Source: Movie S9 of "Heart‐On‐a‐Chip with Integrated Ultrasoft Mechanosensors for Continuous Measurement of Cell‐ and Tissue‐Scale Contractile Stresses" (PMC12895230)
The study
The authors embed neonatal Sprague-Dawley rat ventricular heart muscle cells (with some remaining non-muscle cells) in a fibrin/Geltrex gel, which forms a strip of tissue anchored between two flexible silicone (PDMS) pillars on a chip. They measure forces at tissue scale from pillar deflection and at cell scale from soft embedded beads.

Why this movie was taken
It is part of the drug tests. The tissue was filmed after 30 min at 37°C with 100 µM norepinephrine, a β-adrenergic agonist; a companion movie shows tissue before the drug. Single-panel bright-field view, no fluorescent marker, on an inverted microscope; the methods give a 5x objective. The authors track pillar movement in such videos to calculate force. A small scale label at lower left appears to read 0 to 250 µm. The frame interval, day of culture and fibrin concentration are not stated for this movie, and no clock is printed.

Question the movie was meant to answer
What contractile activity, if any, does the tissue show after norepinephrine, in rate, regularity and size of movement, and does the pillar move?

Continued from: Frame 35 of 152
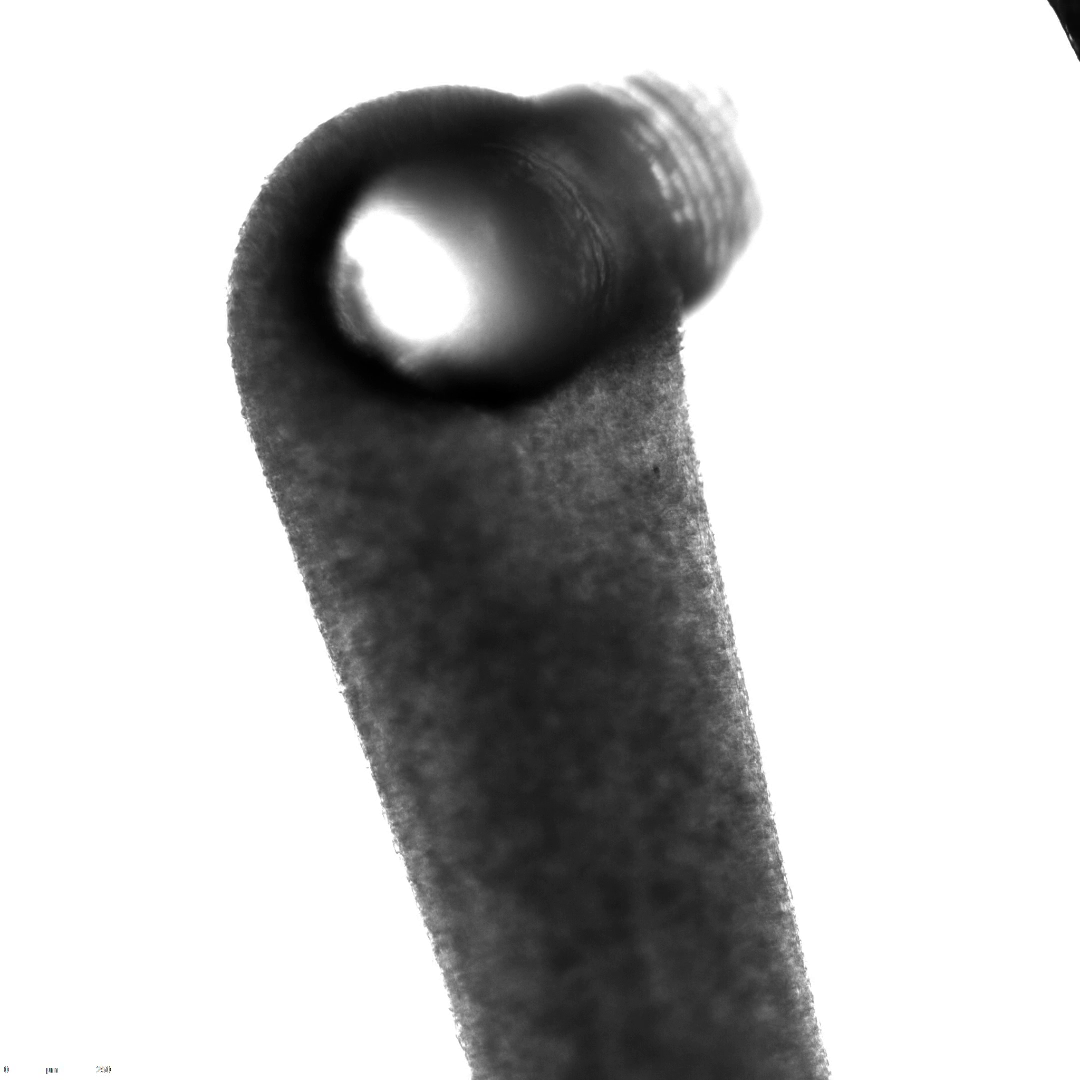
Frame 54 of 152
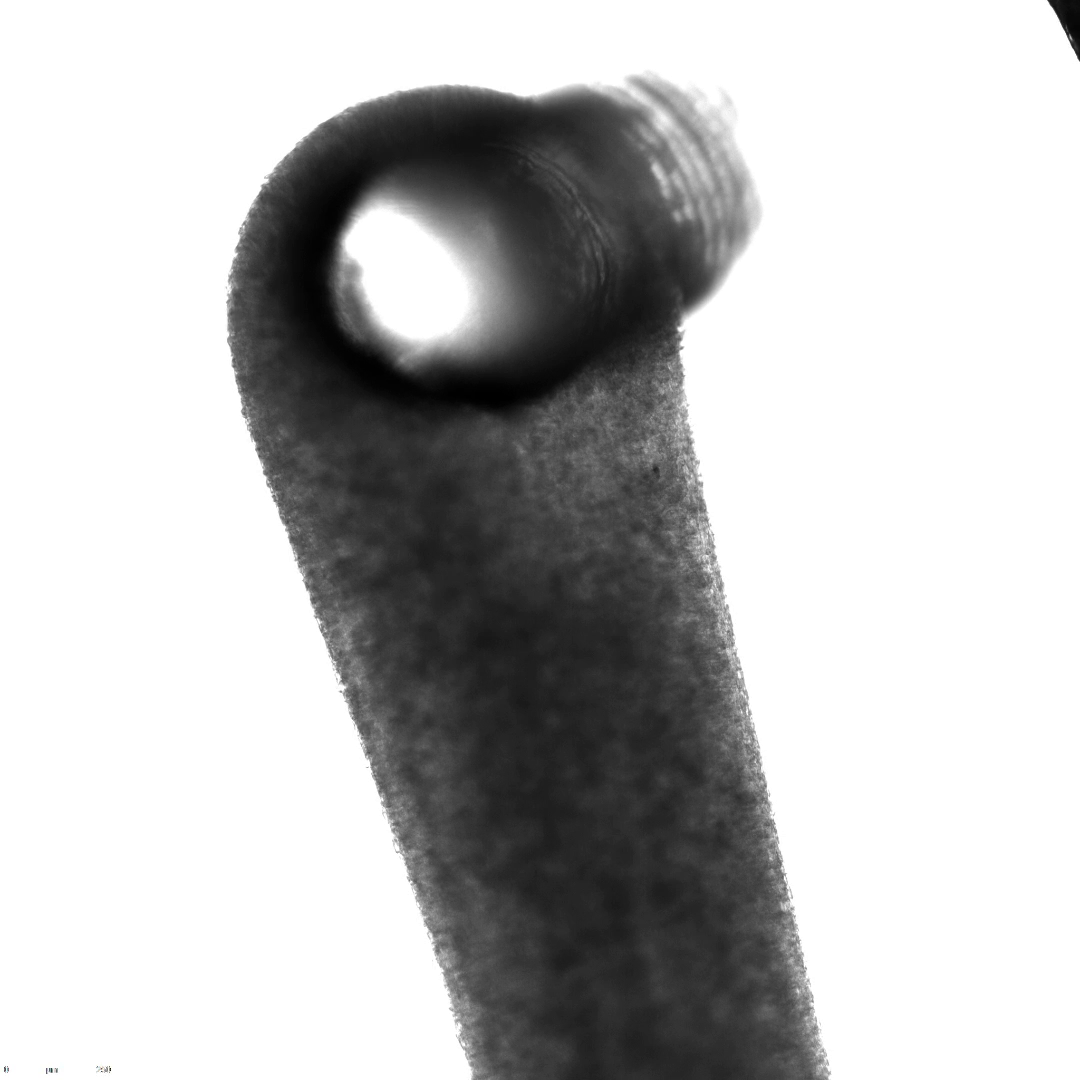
The heart muscle strip stays in diastole throughout this interval. The tissue cap and pillar keep the resting position they reached after the second beat, with no visible pull or progressive drift. The pauses between sampled moments are shorter than the five or so frames a twitch takes, so a full-size extra beat is unlikely to have been missed.

The pillar returns to the same place after each beat and stays there, which argues against a build-up of diastolic tension (contracture), as gross calcium overload from the high norepinephrine dose could cause. Myocytes are probably holding calcium low while the membrane of some pacemaking cells drifts toward threshold, which bright field cannot show.

If the first interval of about 25 frames repeats, the third beat is due about now, but its onset is not yet visible. The next few frames will therefore test whether the rhythm is regular.

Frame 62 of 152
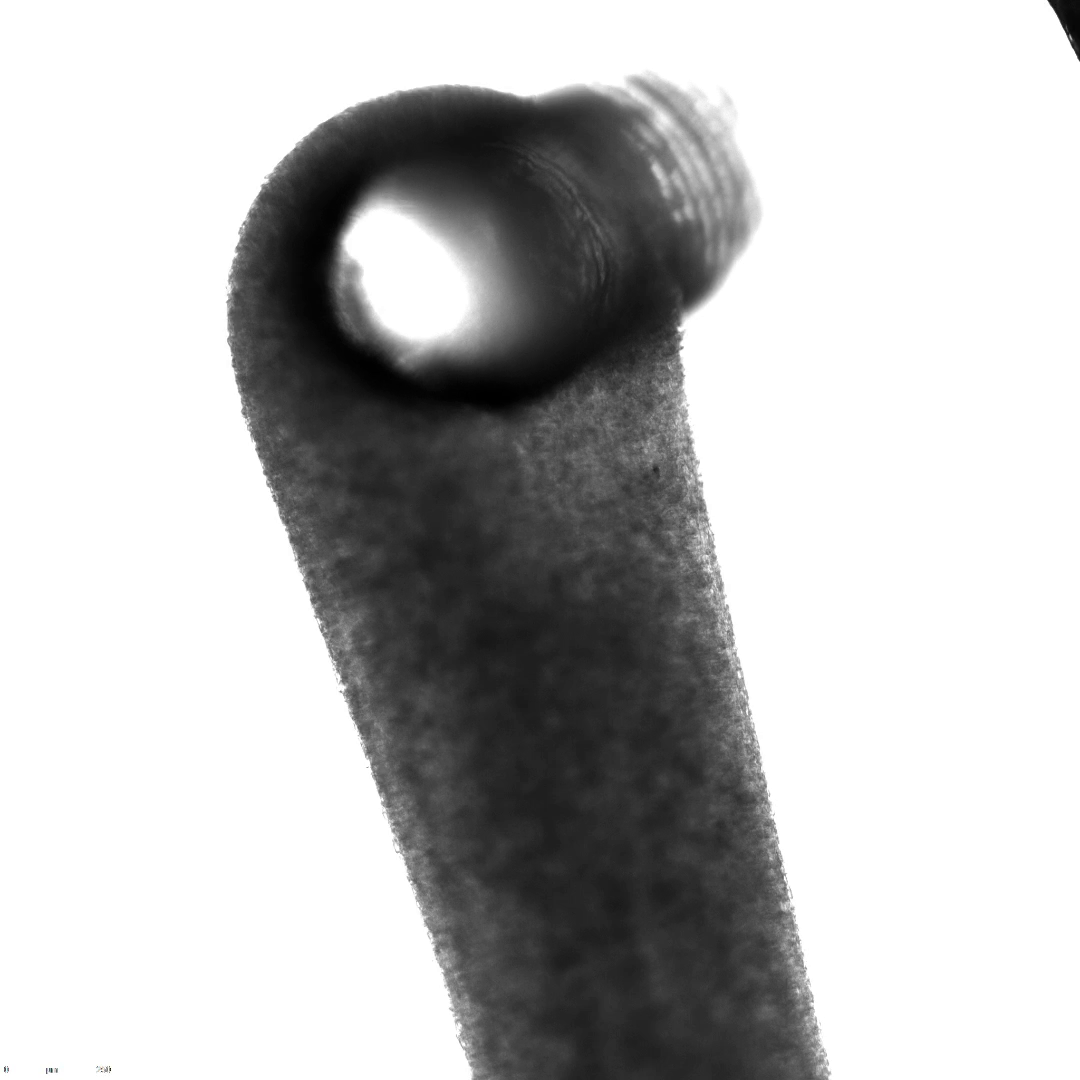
The heart muscle strip is still in diastole, and its third beat is now late. The tissue cap and pillar hold their resting position throughout, with no partial pull or local twitch in the muscle below. The second onset-to-onset interval has therefore already reached about 33 frames, against about 25 for the first, so the spontaneous rhythm is not strictly regular.

Because the first two twitches were similar in size and timing, the variation probably lies in when a beat is triggered rather than in the contractile machinery. Pacemaking cells may be depolarizing more slowly toward threshold, or an impulse may have failed to spread; bright field cannot separate these, although a blocked impulse might have left some local movement. In other work β-adrenergic stimulation usually speeds pacemaking, so a lengthening pause is not what a simple rate increase predicts. Receptor desensitization or ordinary variability in neonatal tissue could explain it, but two intervals without a baseline cannot decide.

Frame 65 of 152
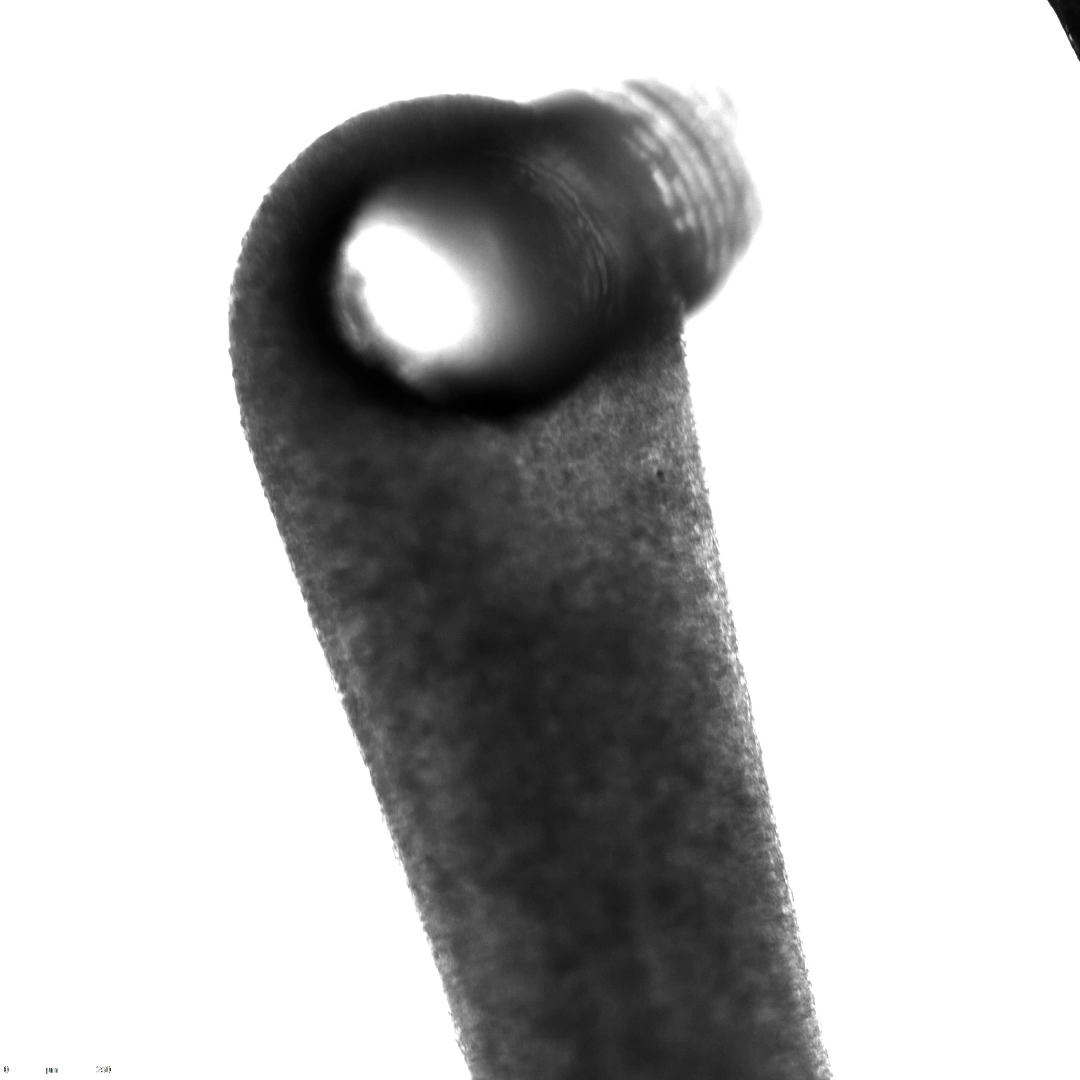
The heart muscle strip fires its delayed third beat, peaks and is now beginning to relax. Tissue cap and pillar start toward the out-of-view anchor at frame 63, with texture smeared along the strip, and peak at frame 64. By the current frame the cap has given back about a quarter of its travel, and muscle farther down the strip about half, so relaxation shows there before it reaches the post. The second onset-to-onset interval is about 34 frames, against 25 before, confirming an uneven rhythm. A single dropped impulse from an otherwise regular 25-frame pacemaker would have left a gap near 50 frames, so variable pacemaker depolarization is likelier. Alternatively, the second beat came early and this gap includes a compensating pause.

Peak travel is again roughly 30–35 µm, and the dark spot below the pillar moves less than the post, as before. The longer rest thus brought no obvious change in beat size, although rat myocardium often contracts more strongly after rest in other work. Calcium stores had probably already refilled by the shorter interval, so timing varies while recruitment seems steady.

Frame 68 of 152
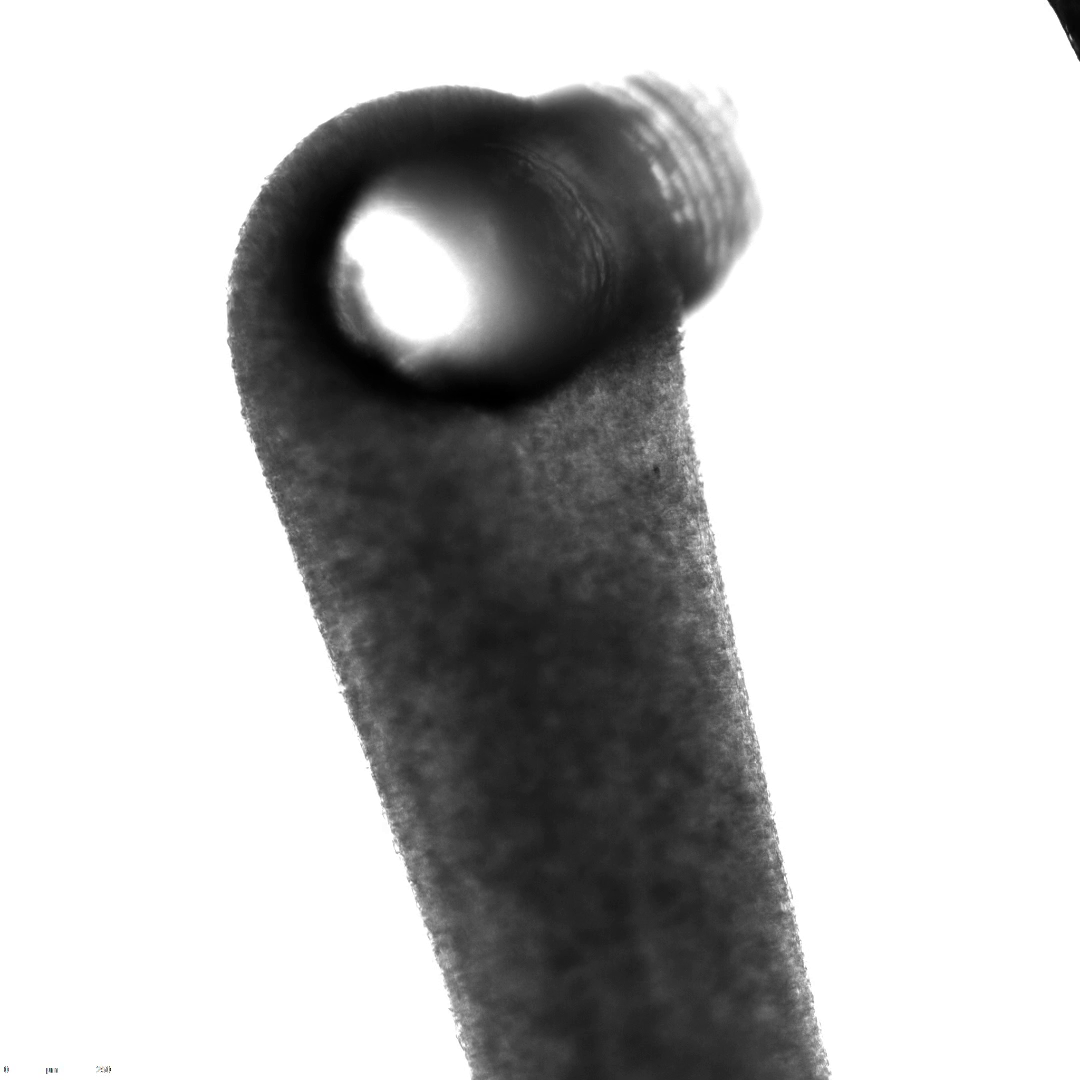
The heart muscle strip finishes relaxing from its third beat and re-lengthens. By frame 67 the tissue cap and pillar have recovered about three-quarters or more of their peak travel away from the out-of-view anchor, and by the current frame they are within about 2 µm of rest, so the return from the peak, roughly 30–35 µm, matches the inward pull. The last part of the recoil is smaller than the first, as expected when calcium is removed and cross-bridges detach while the bent pillar loses its restoring force. The dark spot below the pillar again travels less than the post, so the strip is stretching out rather than drifting.

Onset to near-complete recoil spans about five frames, as in the earlier beats. The longer pause therefore changed neither twitch size nor duration visibly, which supports variable triggering acting on a steady contractile response. Prompt release also argues against calcium overload holding the muscle shortened, but without a drug-free comparison it cannot be credited to norepinephrine.

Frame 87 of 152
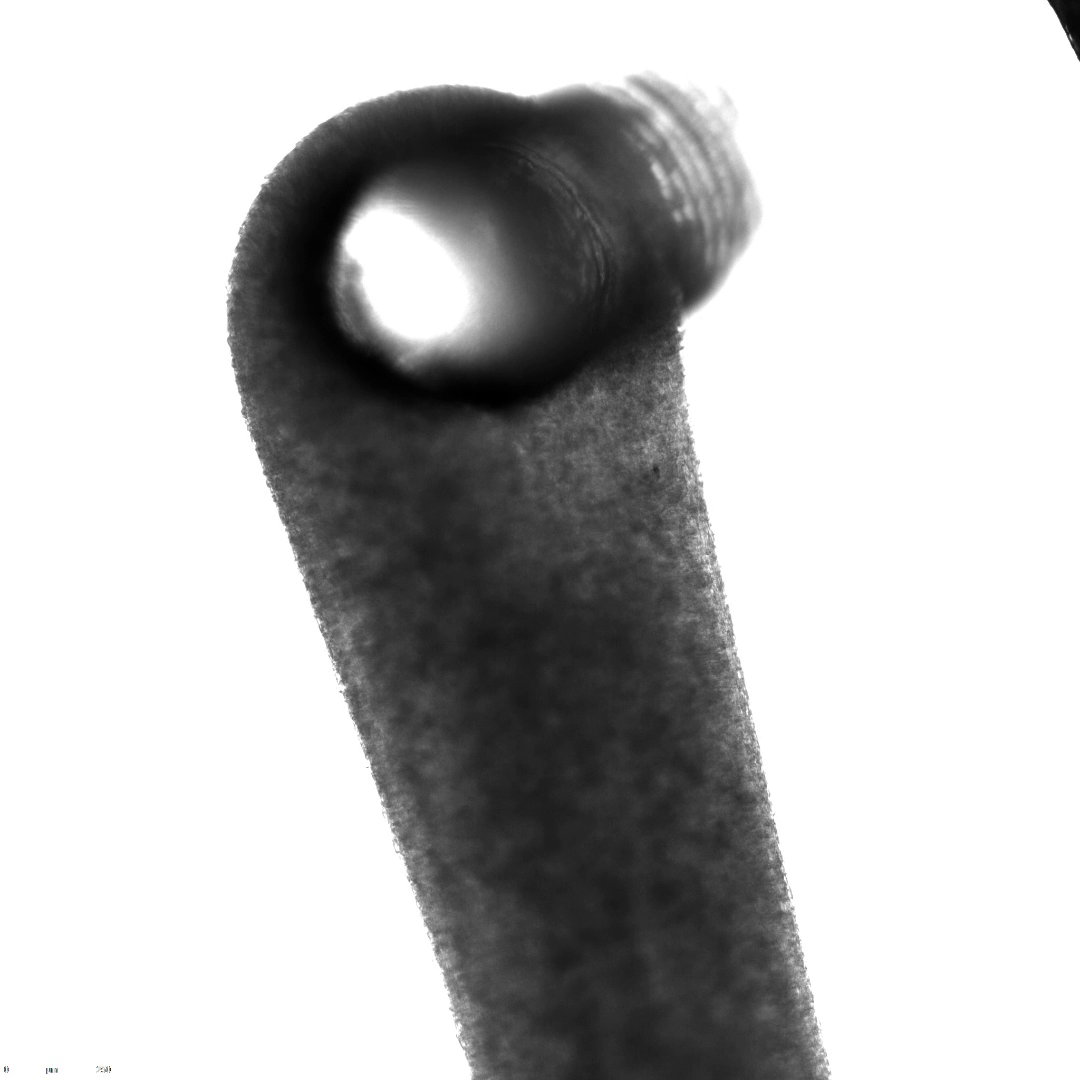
The heart muscle strip is back in diastole after its third beat. The tissue cap and pillar recoil by at most a few more micrometres after frame 68, close to the limit of what can be resolved, and then hold still. A similar small tail followed the first beat, and probably reflects the last cross-bridges detaching and the matrix and pillar settling.

The cap and pillar have returned to essentially the same rest position after all three beats, so the muscle shows no visible build-up of diastolic tension. It also shows no full-size extra beat, since the gaps between sampled moments are shorter than a twitch.

About 24 frames have now passed since the third onset, nearly the whole first interval of 25 but well short of the second, 34. The fourth beat is therefore not yet late. Its timing will show whether the rhythm returns toward the shorter interval, stays slow or varies further.

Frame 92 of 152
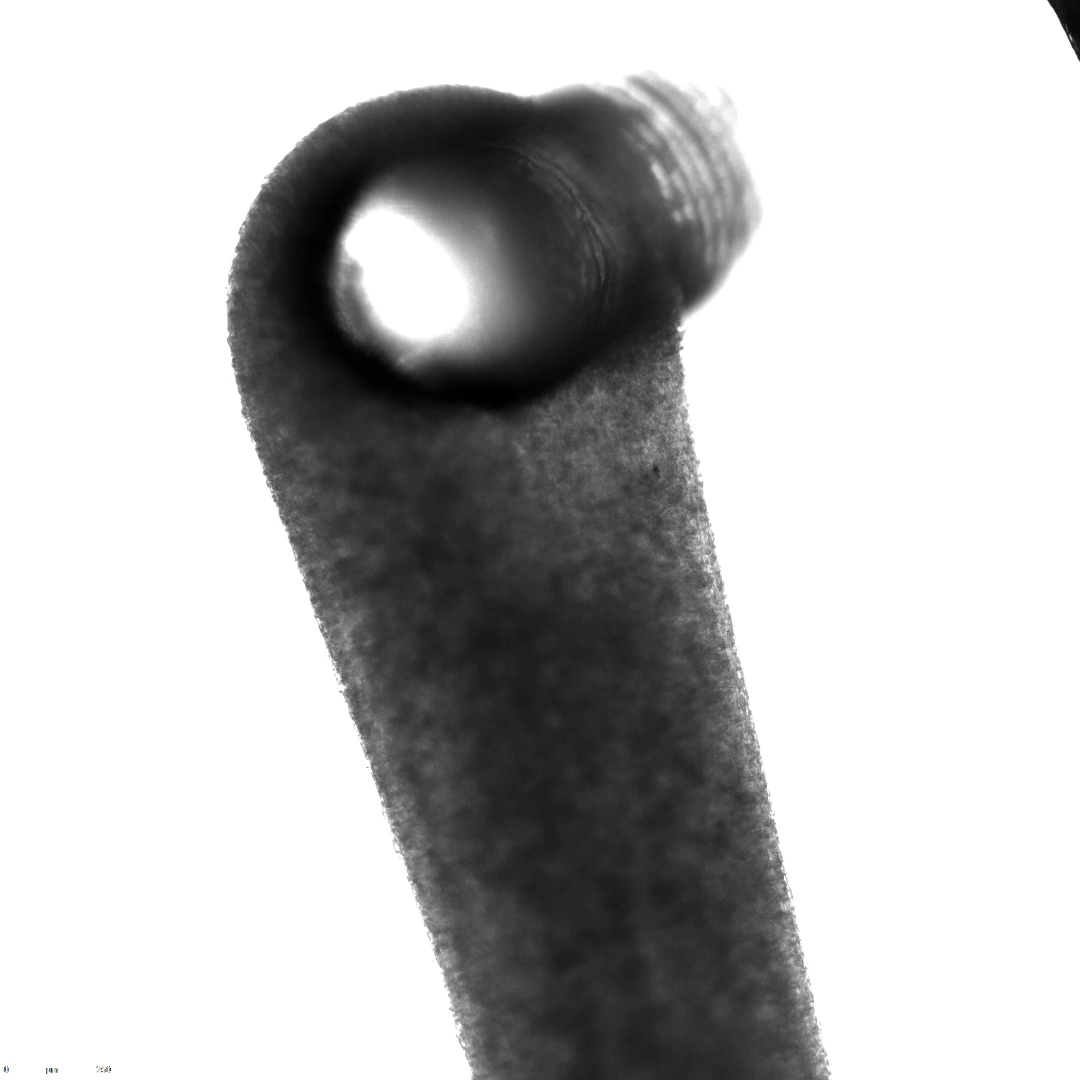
The heart muscle strip remains in diastole, and no fourth beat has begun. The tissue cap, pillar and dark spot in the muscle below hold their resting positions throughout, without even the small shift that marked earlier onsets.

About 29 frames have now passed since the third onset, so this pause already exceeds the first interval of 25 but not the second, 34. The rhythm has therefore not returned to its shorter interval. The cells that trigger the beat are probably still depolarizing toward threshold, while the rest of the myocytes sit quiet with low calcium. Alternatively, the 25-frame interval may have been the unusually short one, and a slower pace may be the more typical state.

Two longer pauses in a row give no sign of the rate climbing within this recording, but without a drug-free comparison or frame interval they cannot show whether norepinephrine had already raised it.

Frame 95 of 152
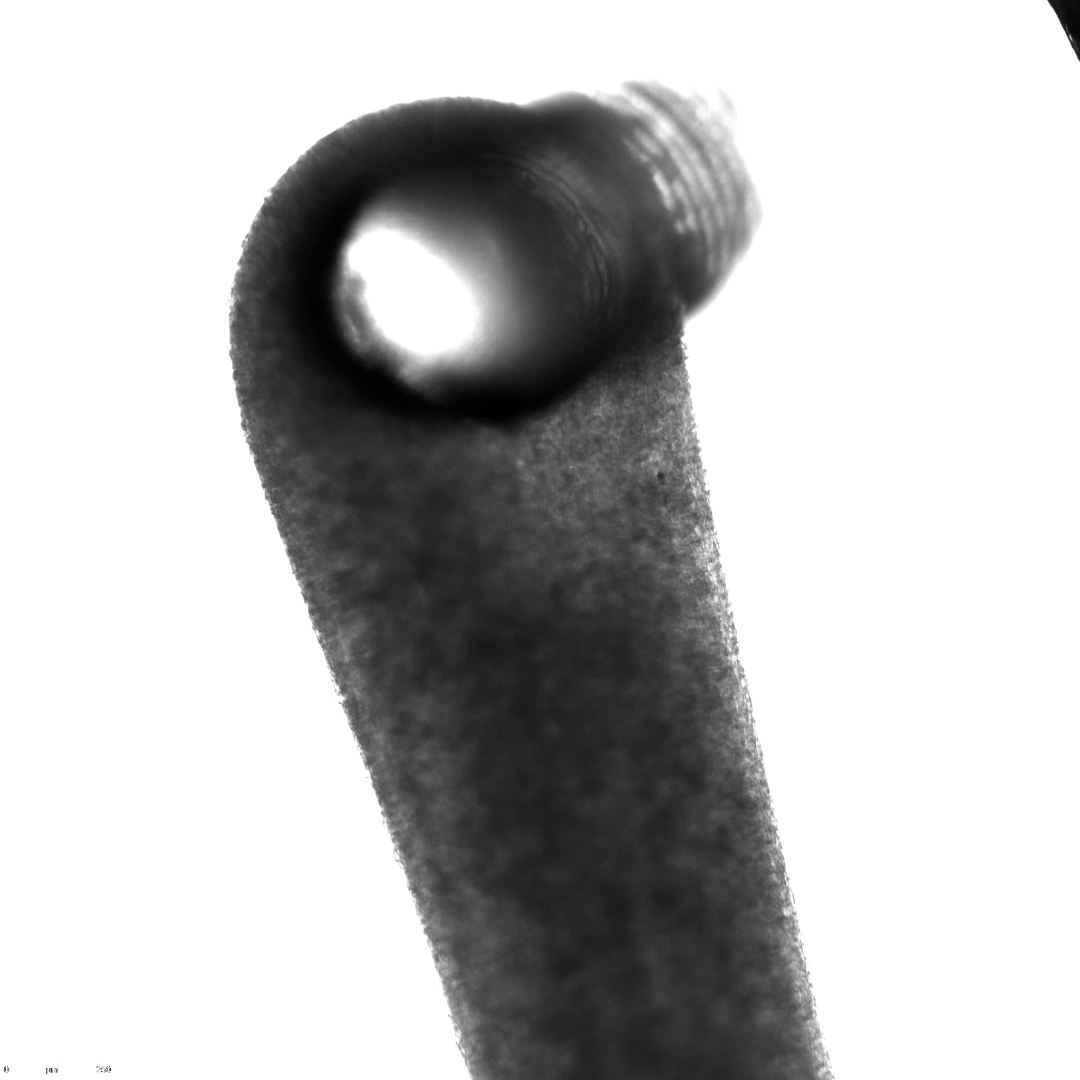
The heart muscle strip fires its fourth beat and is now at or near peak shortening. The upstroke has already begun at frame 93: the tissue cap and the muscle farther down the strip have each moved about 7 µm, while the pillar's opening has barely followed. Nearly all the travel toward the out-of-view anchor is done by frame 94, with little movement after. The third onset-to-onset interval is therefore about 30 frames, after 25 and 34. The first two gaps sum to 59 frames, close to two gaps of this length, so the second beat may simply have come early, with a compensating pause after it, while a main pacemaker kept its roughly 30-frame pace. Scattered pacemaker timing remains possible with only three intervals.

Travel is again roughly 30–35 µm, and the dark spot below the pillar moves less than the post, so the muscle probably recruits a similar share of its myocytes each time. The upstroke is as quick as before, with most of the rise falling between two frames. It is not evidence that norepinephrine is strengthening or speeding contraction during the recording.

